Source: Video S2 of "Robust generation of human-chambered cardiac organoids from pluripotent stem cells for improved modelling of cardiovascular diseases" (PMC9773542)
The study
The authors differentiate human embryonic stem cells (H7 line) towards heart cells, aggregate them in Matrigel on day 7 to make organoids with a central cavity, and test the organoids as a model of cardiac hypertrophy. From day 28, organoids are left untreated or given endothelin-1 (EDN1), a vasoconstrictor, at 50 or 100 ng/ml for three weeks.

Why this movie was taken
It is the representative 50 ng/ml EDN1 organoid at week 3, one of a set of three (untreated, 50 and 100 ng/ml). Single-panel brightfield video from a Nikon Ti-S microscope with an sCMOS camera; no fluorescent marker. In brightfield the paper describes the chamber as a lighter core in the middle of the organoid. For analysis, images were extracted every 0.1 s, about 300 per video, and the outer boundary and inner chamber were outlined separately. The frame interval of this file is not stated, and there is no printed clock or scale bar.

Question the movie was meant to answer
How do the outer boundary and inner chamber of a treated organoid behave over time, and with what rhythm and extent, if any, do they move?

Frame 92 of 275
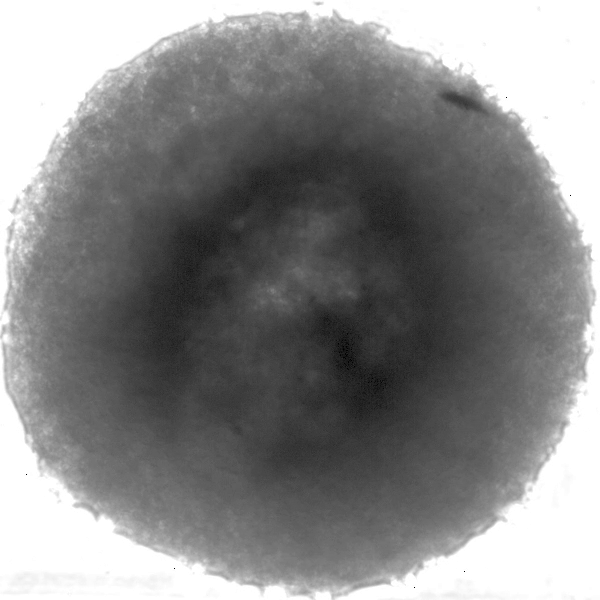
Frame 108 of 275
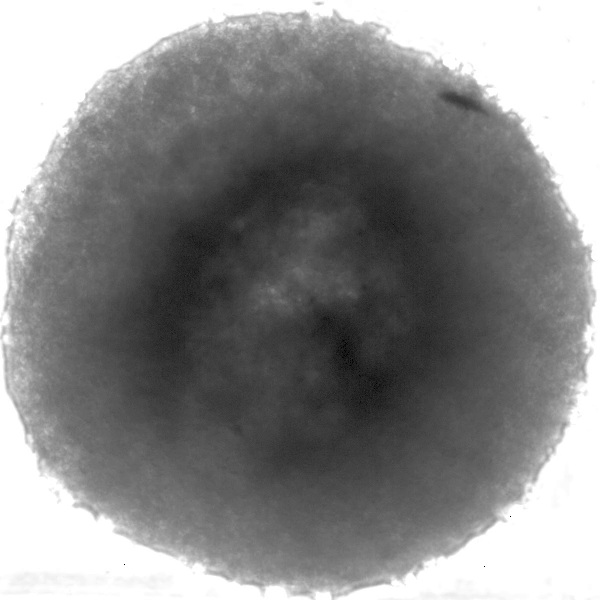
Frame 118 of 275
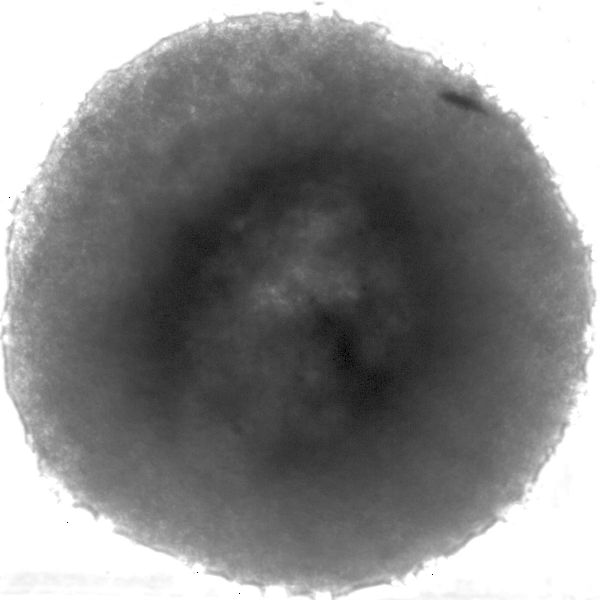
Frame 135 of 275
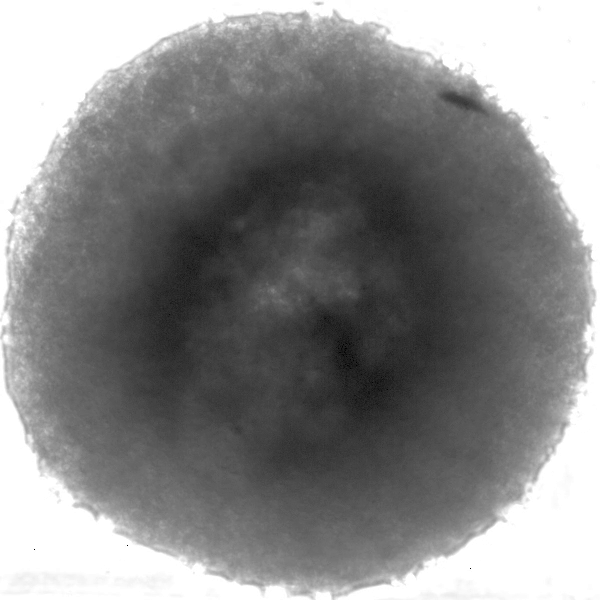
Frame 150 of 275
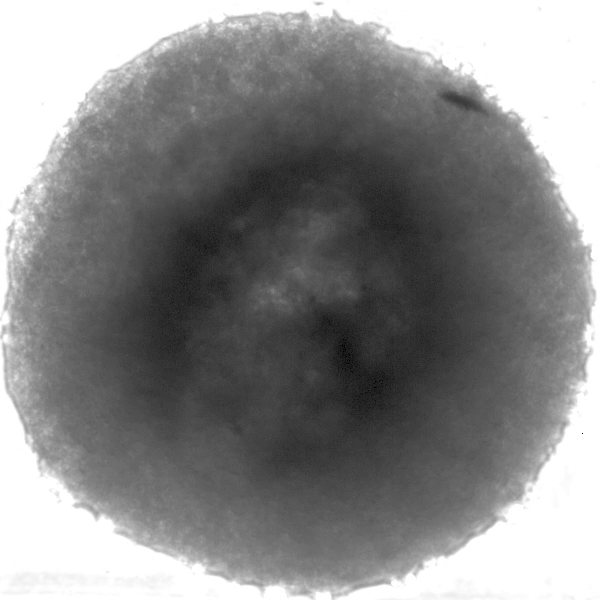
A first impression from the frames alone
Two pauses of nearly equal length (31-32 frames against a usual 25-27), neither set off by an early beat. Peaks at frames 11, 36, 63, 89, 121, 147, 172, 198, 224 and 255 give intervals of 25, 27, 26, 32, 26, 25, 26, 26 and 31 frames. The kymograph shows the same two wide gaps. The two long intervals are about 1.2 times normal, almost equal to each other, and far short of the doubling expected from one dropped beat. No premature contraction comes before either, and no small twitch occurs inside them, so this is not the usual pause after a visible extra beat. Inference: the pacemaker may have two preferred cycle lengths, through a switch of site, a concealed discharge that resets its clock, or conduction block around a faster unseen oscillator, in which case both intervals would be whole multiples of a shorter period (4 and 5, or 5 and 6 units would fit roughly). Two events cannot choose between these. Duplicated or irregularly timed frames must be excluded first.

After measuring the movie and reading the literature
Two similar long pauses in a beating organoid
In one lab-grown heart organoid, two of nine gaps between beats were about 22% longer than the rest, with no early beat before them and no small twitch seen in the outer wall, but this is too few to show that its pacemaker has two settings.

The limits come first. This is one organoid with nine intervals, no timestamps and no electrical signal, so the cause of the pauses cannot be tested here.

What is seen is clear. The organoid contracts ten times in 275 frames, at the first reader's frames. Seven intervals cluster at 25.84 +/- 0.45 frames and two stand apart at 32.09 and 31.35. A separate onset measure agrees.

Frame artefacts are unlikely but not wholly excluded. No frame is repeated. If six frames had been lost late in an ordinary interval, the slow relaxation would jump; six of seven ordinary intervals have no such jump, but the one after beat 36 does have a step of that size. The 100 ng/ml movie, in the same format, beats with a CV of 1.8%.

Neither pause follows an early beat, and all ten beats have the same size and width. In all eight sectors of the outline an injected twitch of 2% of a beat would have stood out, and none is present in either pause. The core is different: even a 5% twitch there would be missed. An electrical event without contraction would be missed everywhere.

The interpretation cannot be decided. The two groups separate more than nine draws from a single-peaked distribution usually would (0.01-0.44%), a point against my reading of ordinary variability, but that test was chosen after the gap was seen. Whole-number fits mean little, since 70% of possible long intervals would fit some ratio. The one complete group does not shorten before its pause, unlike classic Wenckebach block. The two post-pause beats show the usual regional order, and a half-organoid delay of 0.2 frame would have shown; 0.1 frame would not.

Endothelin is not implicated. Among the three brightfield organoids, one per dose, the untreated one has similar total variability (8.6% against 9.6%) but no separate long group, and the higher-dose one is regular. No treatment effect can be inferred.

The paper summarises rhythm as mean and SD of intervals, with no significant SD change at 50 ng/ml, and plots a 50 ng/ml trace that does not match this file. The pattern is not described in what I read. Nearest in print is beat-rate variability in hESC and hiPSC clusters (PMC6773847), usually smaller and single-peaked. What remains new is a small pattern, two of nine intervals in one organoid. Several minutes of timestamped calcium imaging would settle it.

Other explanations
1. Exit block around a faster hidden oscillator (about 17%). FOR: each pause is under two cycles, and the second ends five beats after the first. AGAINST: in the one complete group the intervals do not shorten (25.39, 25.70, 25.64, 25.84), unlike classic sinoatrial Wenckebach. Whole-number fits carry no weight: 70% of long intervals from 28 to 40 frames fit some k:k+1 ratio within 2.5%. Electrical test impossible here.
2. Concealed discharge resetting the clock (about 12%). FOR: predicts a non-doubled pause without an early beat. AGAINST: no outer-wall twitch of 2% or more in any of 8 sectors. NOT EXCLUDED: a core event or one without contraction.
3. Switch of pacemaker site (about 9%). FOR: known in stem-cell monolayers. AGAINST: 0 of 2 post-pause beats show a changed regional order. LIMIT: an injected shift of 0.1 frame gives 0.048-0.053, inside the ordinary range, so smaller shifts are invisible.
4. Irregular frame timing (about 7%). FOR: no timestamps; one ordinary interval has a step that six lost frames could make. AGAINST: no duplicates, no such step in 6 of 7 ordinary intervals, and S3, in the same 600-pixel format, is regular to 1.8%.

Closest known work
Nearest: PMC6773847 (opened). Same: spontaneous interval variability in human stem-cell heart clusters (21 hESC, 19 hiPSC). Differs: mean CV 0.020 and 0.030, mostly single ellipsoid Poincare plots; here 0.096 in one organoid, with two outlying intervals. What is left as new is only that pattern, two long of nine.
PMC6403385 (opened in passages): hiPSC aggregates; intervals outside an envelope were filtered out, so rare pauses could be removed.
PMC8178324 (opened in passages): interval distributions across hES clusters; no two-level rhythm within one cluster in the passages read.
PMC8920264 (opened in passages): pacemaker translocation in 2D hESC cultures by electrode array; no long pauses in the passages read.
PMC4337365 (opened in passages): review of sinus pauses and exit block from intrinsic pacemaker defects.
PMC12905712 (opened in passages): sinoatrial Wenckebach in a patient, with shortening intervals before the pause, absent here.

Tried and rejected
Duplicate frames: none. Lost frames: simulated, excluded as a single late step in 6 of 7 ordinary intervals, not after beat 36. Small beats in the pauses: none in whole-organoid, wall or sector tests with injected positives; core and 10 x 10 block tests failed their own positive controls and count for nothing. Site switch: shifts of 0.2 frame or more excluded, smaller ones not. Whole-number interval fits: no power. Matching to Fig. 5B to recover the clock: no match, so times stay in frames.

